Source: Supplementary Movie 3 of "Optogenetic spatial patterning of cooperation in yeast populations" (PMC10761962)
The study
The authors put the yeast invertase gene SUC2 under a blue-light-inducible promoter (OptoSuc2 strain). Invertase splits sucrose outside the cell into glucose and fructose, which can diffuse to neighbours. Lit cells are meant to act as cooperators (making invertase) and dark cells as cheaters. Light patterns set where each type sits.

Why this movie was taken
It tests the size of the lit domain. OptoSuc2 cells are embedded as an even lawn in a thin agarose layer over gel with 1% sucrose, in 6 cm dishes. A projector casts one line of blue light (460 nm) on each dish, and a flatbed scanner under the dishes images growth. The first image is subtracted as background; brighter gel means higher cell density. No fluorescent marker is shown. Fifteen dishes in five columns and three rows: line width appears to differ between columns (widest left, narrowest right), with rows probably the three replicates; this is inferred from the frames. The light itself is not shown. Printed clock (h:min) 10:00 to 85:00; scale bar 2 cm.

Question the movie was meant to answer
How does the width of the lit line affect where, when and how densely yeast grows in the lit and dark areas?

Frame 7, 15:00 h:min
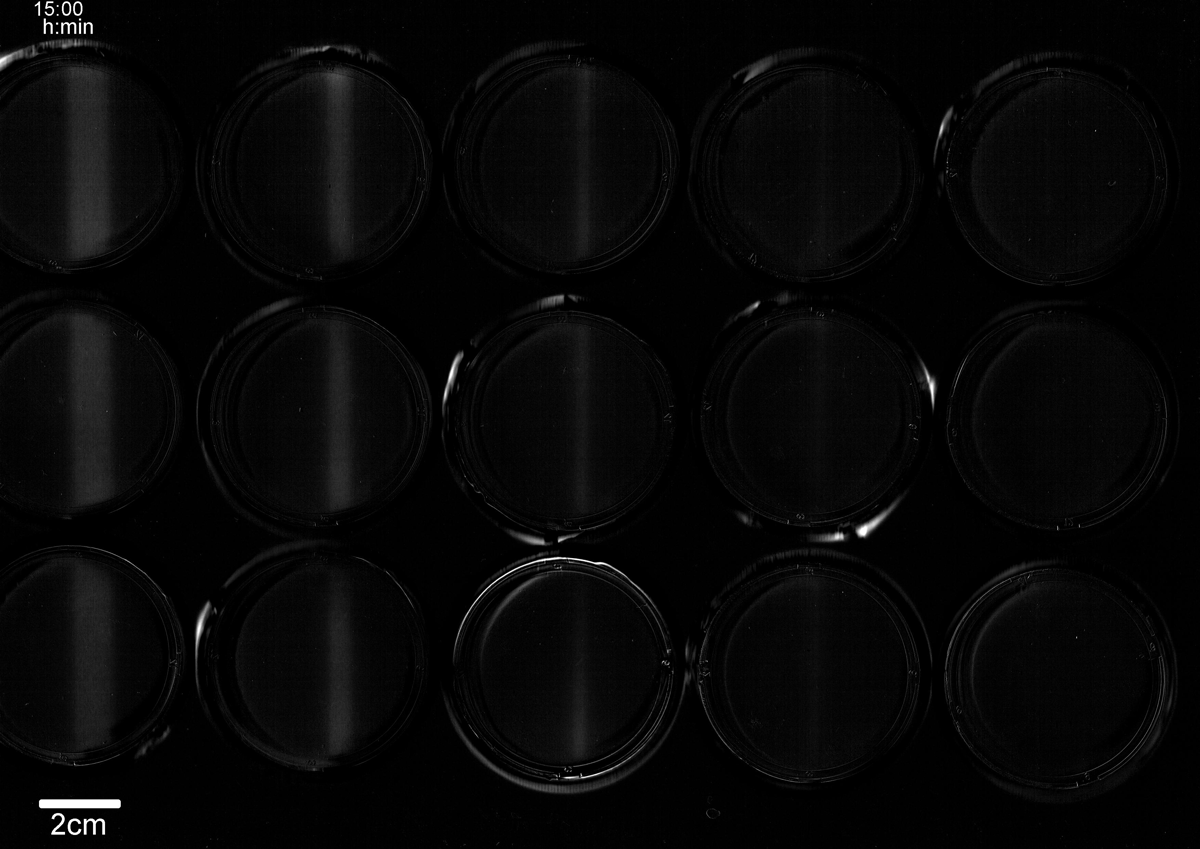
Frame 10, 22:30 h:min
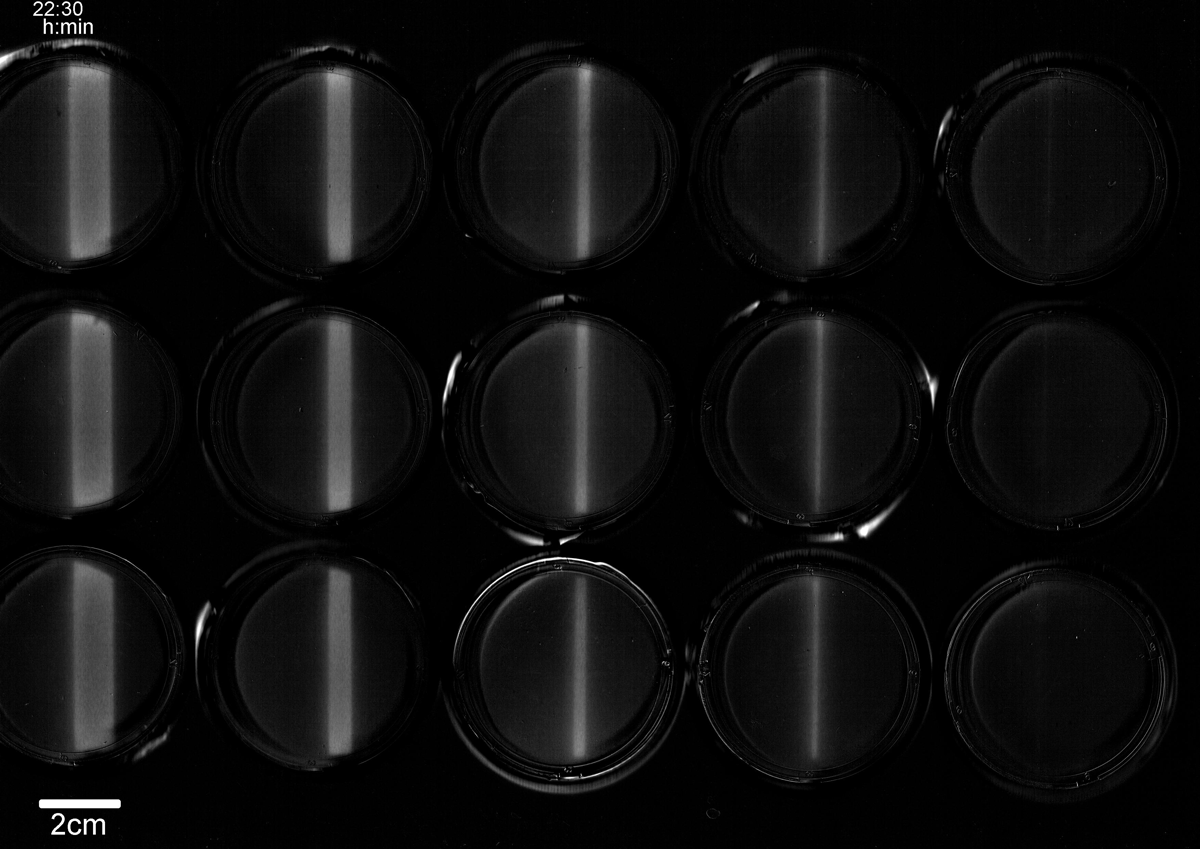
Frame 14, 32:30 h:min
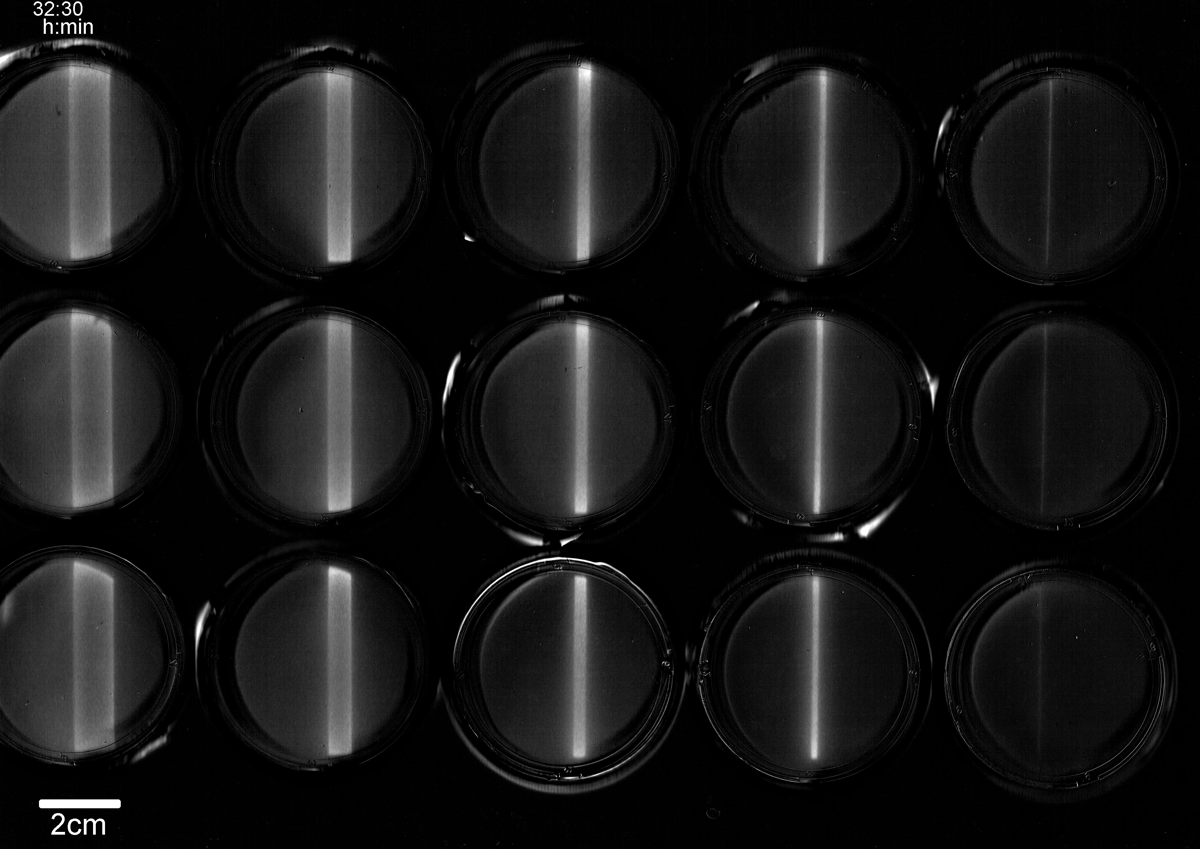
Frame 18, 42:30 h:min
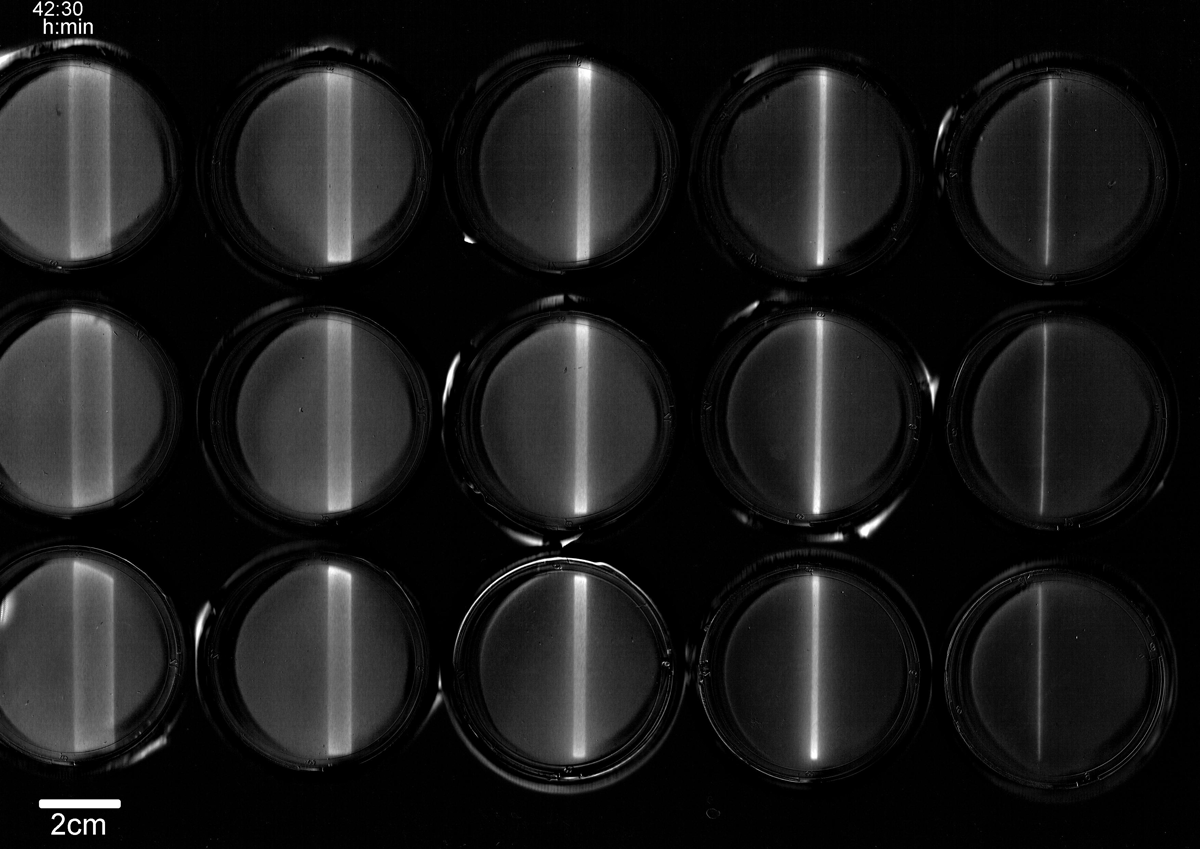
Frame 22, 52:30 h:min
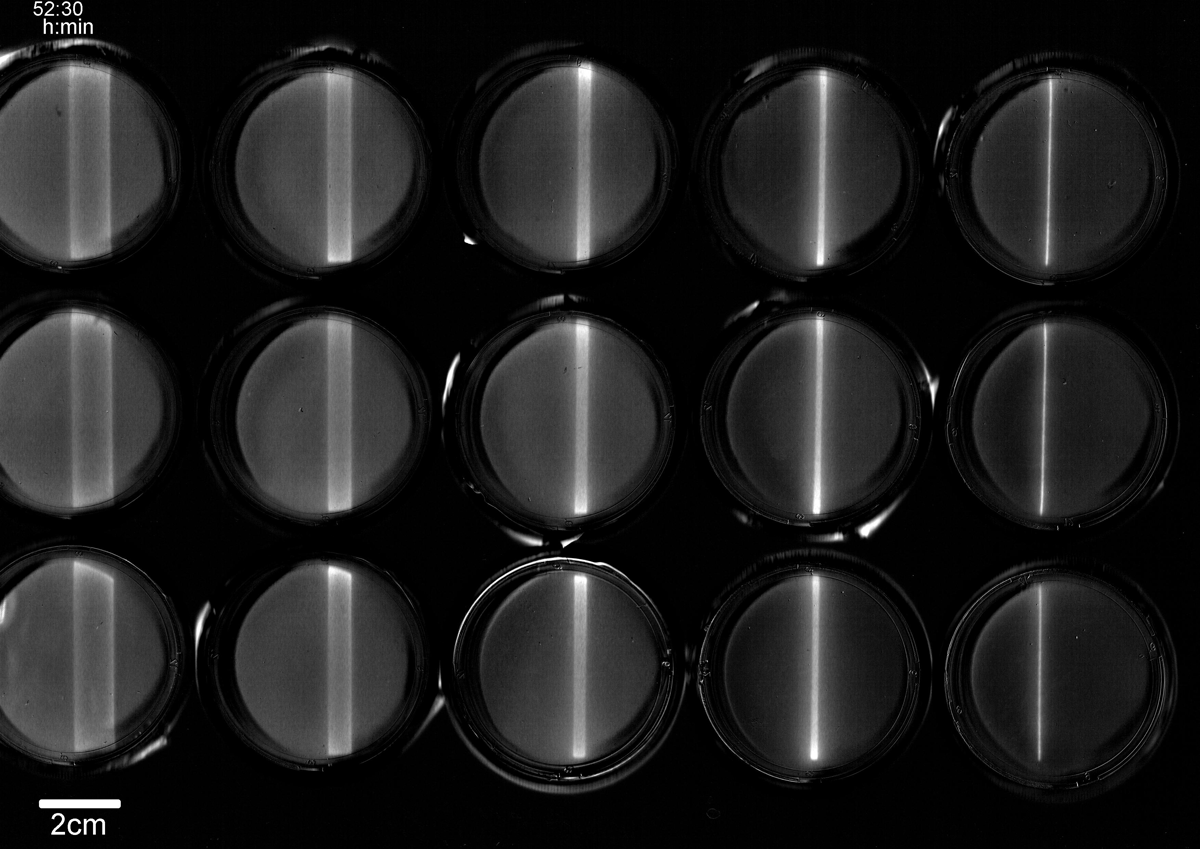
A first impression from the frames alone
Margins of the widest producer bands switch from lagging to leading, and the interior stops early at a modest density. Seen: at 15:00 cells just inside the lit edge are sparser than the middle. By 22:30 they are denser, and two rims persist to 85:00. The interior nearly stops at about 20-22 h, well below the density later reached by narrower lines, so simple crowding is unlikely to stop it. Inference: the limit changes from losing hexose sideways to competing for sucrose or another nutrient that the flanks still supply. The best position for a producer would then depend on time.

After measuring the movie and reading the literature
Wide yeast bands: edges lag, then lead
In wide lit bands of sugar-splitting yeast the edges first lag behind the middle, but at about 20 hours the middle nearly stops and the edges overtake it, a sequence the source paper already describes and models.

No sugar was measured or varied in these movies, so the cause below is inferred; the growth pattern is measured.

Lit cells make invertase, which turns sucrose into hexose that any neighbour can eat. An edge producer loses hexose to the dark side but also sits beside unspent sucrose. The first reader saw the balance flip with time in the widest bands. It does, at 6 of 6 edges in 3 of 3 dishes. At 15 h the margin has 70-83% of the brightness of the middle, at 20 h they are nearly level, and at 22.5 h the margin is 13-16% brighter; the rims last to 85 h. The 5.6 mm bands switch about four hours later and more weakly, in 3 of 3 dishes; no 2.8 mm dish clearly switches. The interior nearly halts at 20-22 h, but in all three dishes it brightens again after about 50 h.

Movie 2 shows the switch along one outline of one dish, at 9 of 9 heights, under graded light. Movie 4's widest lines show it weakly: all 6 edges start low, 4 of 6 end clearly above the middle. Its narrower lines never switch.

Bright beam edges and sharpening fail for the late rims: the same edges are dim first, and the measured light step has no overshoot. A slightly dimmer beam edge may add to the early lag.

The authors' equations give lag, overtaking and an interior plateau near the measured density. Removing sucrose diffusion removes most of the rim, or all of it if yield is fixed. A single-nutrient alternative gave almost no rim with the one setting tried, and dimmer uniform plates yield more on the same medium. But the fit is only partial: the model lag is too weak, its rims too strong, its switch 2-6 h early, and it predicts 2.8 mm rims that are not seen, as the authors' own simulated plot does. A second limiting nutrient is not excluded; leucine was limiting in a related system, and here other nutrients were assumed sufficient.

This is already a main result of the source paper. Fig. 6b plots the final rims, Fig. 6d simulates the 15 h dome and 25 h double peak, and the text, movie description and review reply give the same explanation. Left over are measured crossing times at two widths and an unexplained late brightening. Banded plates with extra amino acids versus extra sucrose would test the cause; final rim height should be more telling than switch time, which the model barely moves with sucrose.

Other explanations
Another nutrient supplied by the flanks (amino acids, nitrogen): about 10% as main cause, more as a contributor. For: leucine limited a related optogenetic invertase system; here cells are BY4741-derived on SC and the authors assume other nutrients suffice. Against: uniform plates at 25% light reach about 0.6e9 versus about 0.4e9 at full light on the same medium; a model with sucrose in excess and one diffusing nutrient gave rims of only 1.08 at 9.8 mm and 1.02 at 5.6 mm. That is one arbitrary parameter set, so it weakens this rival without excluding it.
Better yield at low hexose near the edge: likely contributor, under 5% alone. It leaves a 14% rim when sucrose diffusion is nearly off, but a fixed-yield model still makes rims of 1.76.
Brighter beam edge: under 2%. Supp. Fig. 7 shows no overshoot at a light step, and the same margins are sparser until about 18-20 h.
Dimmer or blurred beam edge: cannot make the late rims, but may add to the early lag; in Supp. Fig. 7 the signal falls about 5% over 3 mm toward the edge and the step is about 0.5 mm wide. About 30% as a substantial part of the early lag.
Sharpening or display: under 2%; rims are absent early at the same edges and in 2.8 mm bands, and grade inward over several mm. No unsharpened scan was available.
Crowding: under 3%, since narrower lines get much denser.

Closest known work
PMC10761962 (source, opened): same rims, same explanation, simulated time switch; what is left is the measured crossing time by width and the late interior regrowth.
PMC8386412 (Moreno Morales 2021, opened in part): light-patterned optogenetic SUC2 yeast and a ring caused by competition for leucine; there the ring is among cheaters outside the producers and the limiting nutrient is leucine.
PMC2939026 (MacLean 2010, opened in part) and PMC2939028 (its synopsis, opened): cheats can raise total yield through inefficient use of abundant glucose and population structure; no profile across a producer patch.
PMC5902472 (diffusion-limited colony growth, seen in search only): general principle, no invertase.

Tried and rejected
Red and green channels are identical and frame means rise almost smoothly, with no sign of repeated or spliced frames. Changing rim depth moves the crossing by 1-3 h but does not remove the switch. Halving or doubling model sucrose moves the crossing only from 17.0 to 16.5 or 18.0 h, so the first reader's test by varying sucrose could be nearly blind. Beam edge, sharpening and crowding were rejected for the late rims; dimmer beam edge was kept as a possible part of the early lag. Other-nutrient and fixed-yield models were run. A check failed on a missing library.

